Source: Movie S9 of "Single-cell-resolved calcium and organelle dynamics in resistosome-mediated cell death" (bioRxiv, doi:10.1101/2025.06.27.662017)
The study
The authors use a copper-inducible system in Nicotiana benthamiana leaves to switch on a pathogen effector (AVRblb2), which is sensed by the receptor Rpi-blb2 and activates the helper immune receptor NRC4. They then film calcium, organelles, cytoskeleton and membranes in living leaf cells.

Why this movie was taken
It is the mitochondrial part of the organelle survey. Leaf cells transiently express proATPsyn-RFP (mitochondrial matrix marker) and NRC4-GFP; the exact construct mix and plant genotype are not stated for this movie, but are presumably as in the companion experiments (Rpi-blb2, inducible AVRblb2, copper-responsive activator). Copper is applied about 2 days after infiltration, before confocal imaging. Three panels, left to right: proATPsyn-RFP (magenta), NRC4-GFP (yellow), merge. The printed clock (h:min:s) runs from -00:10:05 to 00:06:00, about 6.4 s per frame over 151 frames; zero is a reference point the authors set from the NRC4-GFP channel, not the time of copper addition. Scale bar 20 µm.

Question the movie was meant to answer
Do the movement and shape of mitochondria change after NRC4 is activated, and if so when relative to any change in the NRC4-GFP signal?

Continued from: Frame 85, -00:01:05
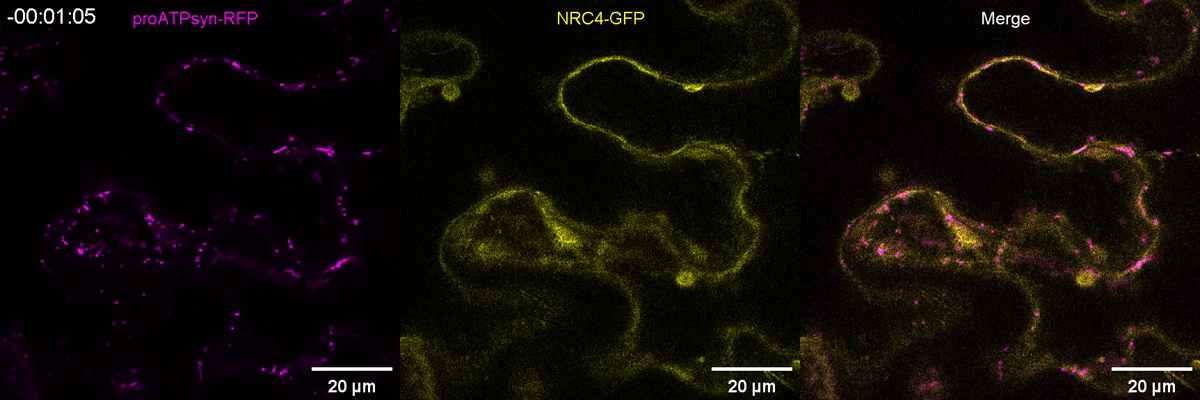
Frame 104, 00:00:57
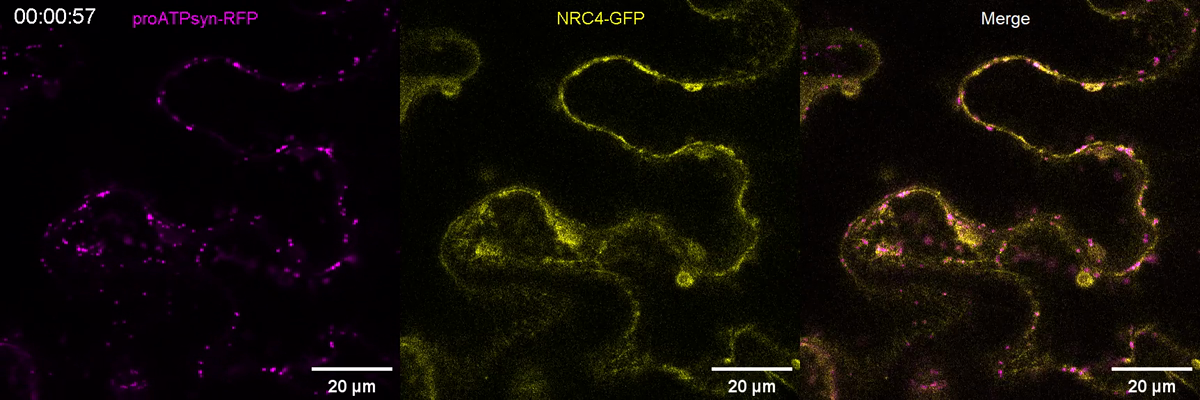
The arrested mitochondria are now rounding up while NRC4-GFP gathers into beads along the cortex, so both changes follow the loss of transport. The same organelles can be followed with only small shifts, and those that were rods shorten from about 2 µm to 1.4 µm, mostly between -0:50 and 0:57. Because the organelles stay put and most dots remain sharp, loss of focus is unlikely to explain this; reorientation is possible. The long rod on the upper lobe's lower rim, about 4 µm earlier, divides into separate dots by 0:57, through fission or the rounding of adjoining mitochondria. Swelling, fission and loss of shape control by the cytoskeleton remain candidate causes.

From about -1:00 the NRC4 outline, already brighter since the strands were lost, becomes progressively beaded, clearest around the upper lobe and right-hand rim by 0:57, while cytoplasm beside it dims. Activated NRCs are known to form plasma-membrane-associated puncta (PMC9975940), which these beads probably are, but there is no membrane marker here. NRC4 also brightens around the left lobe's mitochondrial cluster, probably as pooled cytoplasm.

One exception to the stillness is a thin NRC4-marked strand in the left lobe, present by about -0:32 and carrying mitochondria, which shifts to the upper rim by 0:00 and then collapses. Vacuoles still largely exclude NRC4.

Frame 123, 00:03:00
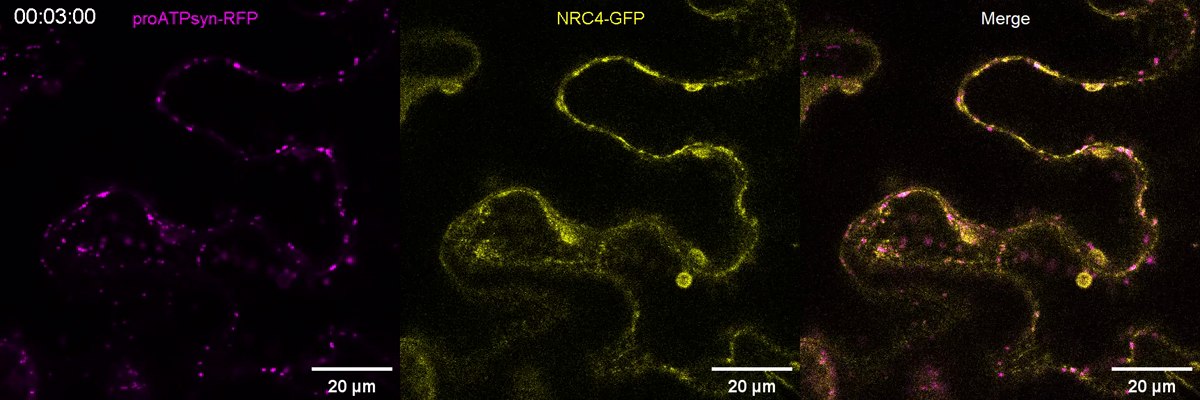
The arrest has become stable: mitochondria that once crossed lobes in seconds now keep their places for two minutes, so the cells show no recovery of actin-myosin transport. The short column in the neck, the cortical dots and the group at the upper lobe's lower rim can all be followed with only slight shifts. Most are dots or short rods. That shape has changed little since 0:57, so rounding was mostly earlier, and the sharp matrix signal argues against wholesale mitochondrial rupture. In the neck's cytoplasmic pool, though, a faint proATPsyn-RFP haze begins to build after about 2:00.

NRC4 keeps its beaded cortical outline, whose beads gain contrast until about 1:40 and then hold, making the redistribution persistent. Plasma-membrane enrichment still cannot be proved without a membrane marker. At the upper lobe's tip, the outline bulges at 1:17 and is thickened or doubled by 1:55, perhaps a cytoplasmic pocket around a mitochondrion.

Cytoplasm is still slowly rounding up: the patch beside the anchored round body becomes a rimmed body by about 1:55, and the left lobe's pool compacts. Vacuoles still largely exclude NRC4, so the tonoplasts have probably not collapsed.

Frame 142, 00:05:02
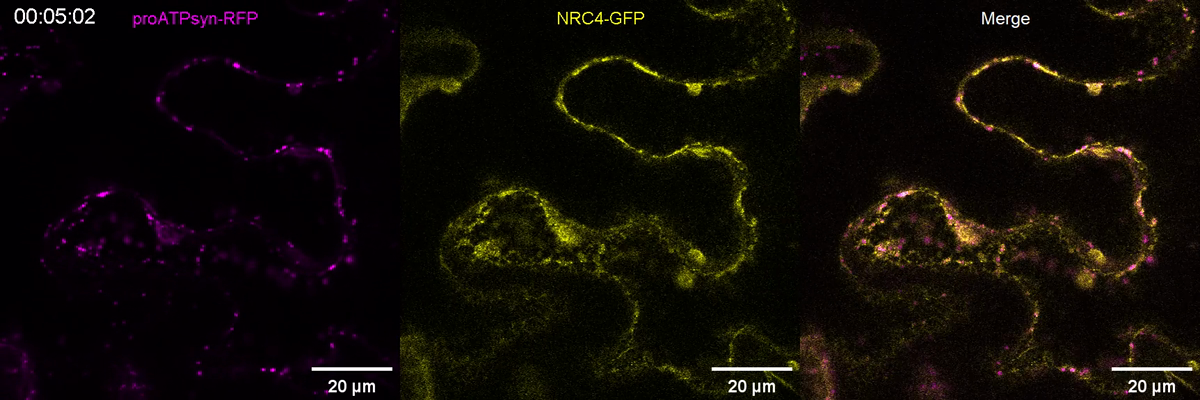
The left-lobe cell's cytoplasm is losing its smooth organisation while mitochondria stay arrested. From about 3:25, NRC4 along the lobe's lower edge and neck changes from a fairly even layer to a coarse mesh with small dark gaps, which grows steadily to 5:02. Swelling or fragmenting endomembranes, or small vacuoles, could exclude NRC4 there, though a shift in the cortical layer's focus is possible. The same mitochondrial column and cortical dots hold their places, still dot-like or short rods.

The neck's NRC4 pool broadens, and the proATPsyn-RFP haze within it rises by about a third. NRC4 there stays level, so bleed-through is unlikely; early matrix leakage, unimported marker or out-of-focus mitochondria remain possible. Sharp dots elsewhere argue against general rupture. The anchored round body loses its crisp NRC4 shell by 3:38 and becomes a dimmer, filled disc, perhaps because its cytoplasmic coat rearranged or it tilted out of focus. On the upper lobe's upper rim, a flat cytoplasmic pocket rounds into a droplet facing the vacuole by 5:02.

The main vacuoles still exclude NRC4, so wholesale tonoplast collapse is not evident.

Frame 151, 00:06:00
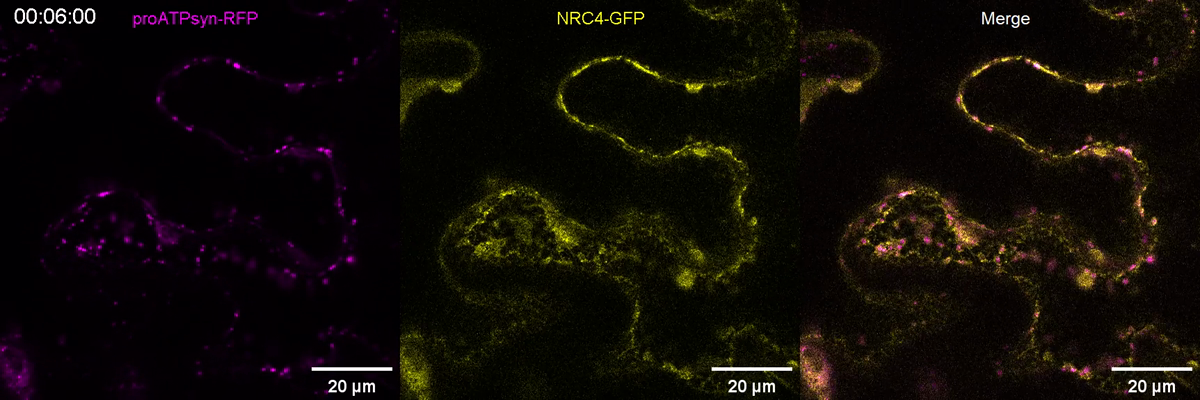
The cells end the movie with mitochondrial transport still arrested, while the left-lobe cell's cytoplasm stays coarse. The same clusters, cortical dots and short rods hold their places for another minute with only slight shifts, and sharp proATPsyn-RFP spots still argue against general matrix release. In the left lobe, the dark gaps in the NRC4 mesh widen only modestly and more dot-like mitochondria show between them. Swelling endomembranes or small vacuoles could do this, though a slow focus change is possible.

The neck's NRC4 pool grows less compact, and the upper of the two round bodies near the pocket dims while the lower stays filled. The droplet on the upper lobe's rim flattens slightly, so its rounding was not a steady progression.

Main vacuoles still exclude NRC4, so no wholesale tonoplast collapse or completed death is seen. Overall, strand loss and a smooth brightening of the NRC4 outline accompany the arrest; rounding of mitochondria and beading of NRC4 follow one to two minutes later. Without a calcium or actin reporter, calcium-driven myosin arrest remains an inference.

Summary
In these leaf epidermal cells, mitochondria travel through thin cytoplasm around large vacuoles, presumably carried by myosin on actin. From -10:05 to about -4:24 they streamed, queued at junctions and dispersed within seconds, while transvacuolar strands formed and dissolved and NRC4-GFP followed the cytoplasm. From about -4:05 most visible strands snapped or shrank. As they went, NRC4 brightened smoothly along the upper lobe's outline by about a fifth, from strand cytoplasm draining into the cortex or early membrane enrichment. Traffic stopped first in the upper lobe (about -3:00) and everywhere in view by -2:35. The stopped rods then rounded up, mostly between -0:50 and 0:57, while from about -1:00 the NRC4 outline became beaded, as expected of resistosome puncta. From about 3:25 the left lobe's cytoplasm became a coarse mesh. Main vacuoles still excluded NRC4 at 6:00, so the movie ends before visible vacuole collapse. Resistosome-driven calcium entry probably links these events, since high calcium inhibits tobacco myosin XI in vitro (PMC3437519), but calcium was not imaged here.

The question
Movement: yes. Motility collapses between about -3:07 and -2:35 and does not recover by 6:00. This is about one and a half minutes before NRC4 beading begins and two and a half before the reference point. It is not before every NRC4 change: the smooth brightening of the outline starts by about -3:30. Resistosomes may therefore be active before puncta are visible.

Shape: yes, but later and less abruptly. Among organelles followed in place, rods shorten from about 2.3 µm at -2:15 to 1.4 µm at 1:04, and one 4 µm rod divides into dots by 0:57. Some short rods remain to the end. Fission, swelling and reorientation cannot be separated. One field without an uninduced control cannot exclude imaging stress.

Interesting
1. Arrest may begin with the motors, before the actin cables are lost. Here strands fail around the time of arrest, which could suggest failing tracks. But in the paper's LifeAct movie, on a similar clock, the network freezes at about -2:00 while bundles remain visible, and these break up mostly between -0:40 and 0:40. Confidence: moderate for the order, low for the cause, as these are different cells. Test: image LifeAct, a calcium reporter and mitochondria together, with channel-dead NRC4 and uninduced controls.

2. Dark gaps open in the left lobe's NRC4 mesh from about 3:25. Endomembranes may be swelling or fragmenting, or small vacuoles forming. A similar perforated texture appears late in the paper's plastid movie. Confidence: moderate that the texture changes, low for identity. Test: z-stacks with ER-lumen and tonoplast markers.

3. A hazy proATPsyn-RFP signal builds in the neck's cytoplasmic pool from about 2:00, by more than half by the end, while NRC4 there stays level and sharp dots persist. Because matrix import needs membrane potential, depolarised mitochondria could leave precursor in the cytosol; partial leakage, defocused mitochondria or plastid autofluorescence could also explain it. In the plastid movie the stroma marker spreads into the cytoplasm by 3:51, so organelle leakage at this stage is plausible. Confidence: low. Test: a potential-sensitive dye such as TMRM, a photoconvertible matrix marker to separate old protein from new, and a chlorophyll channel.

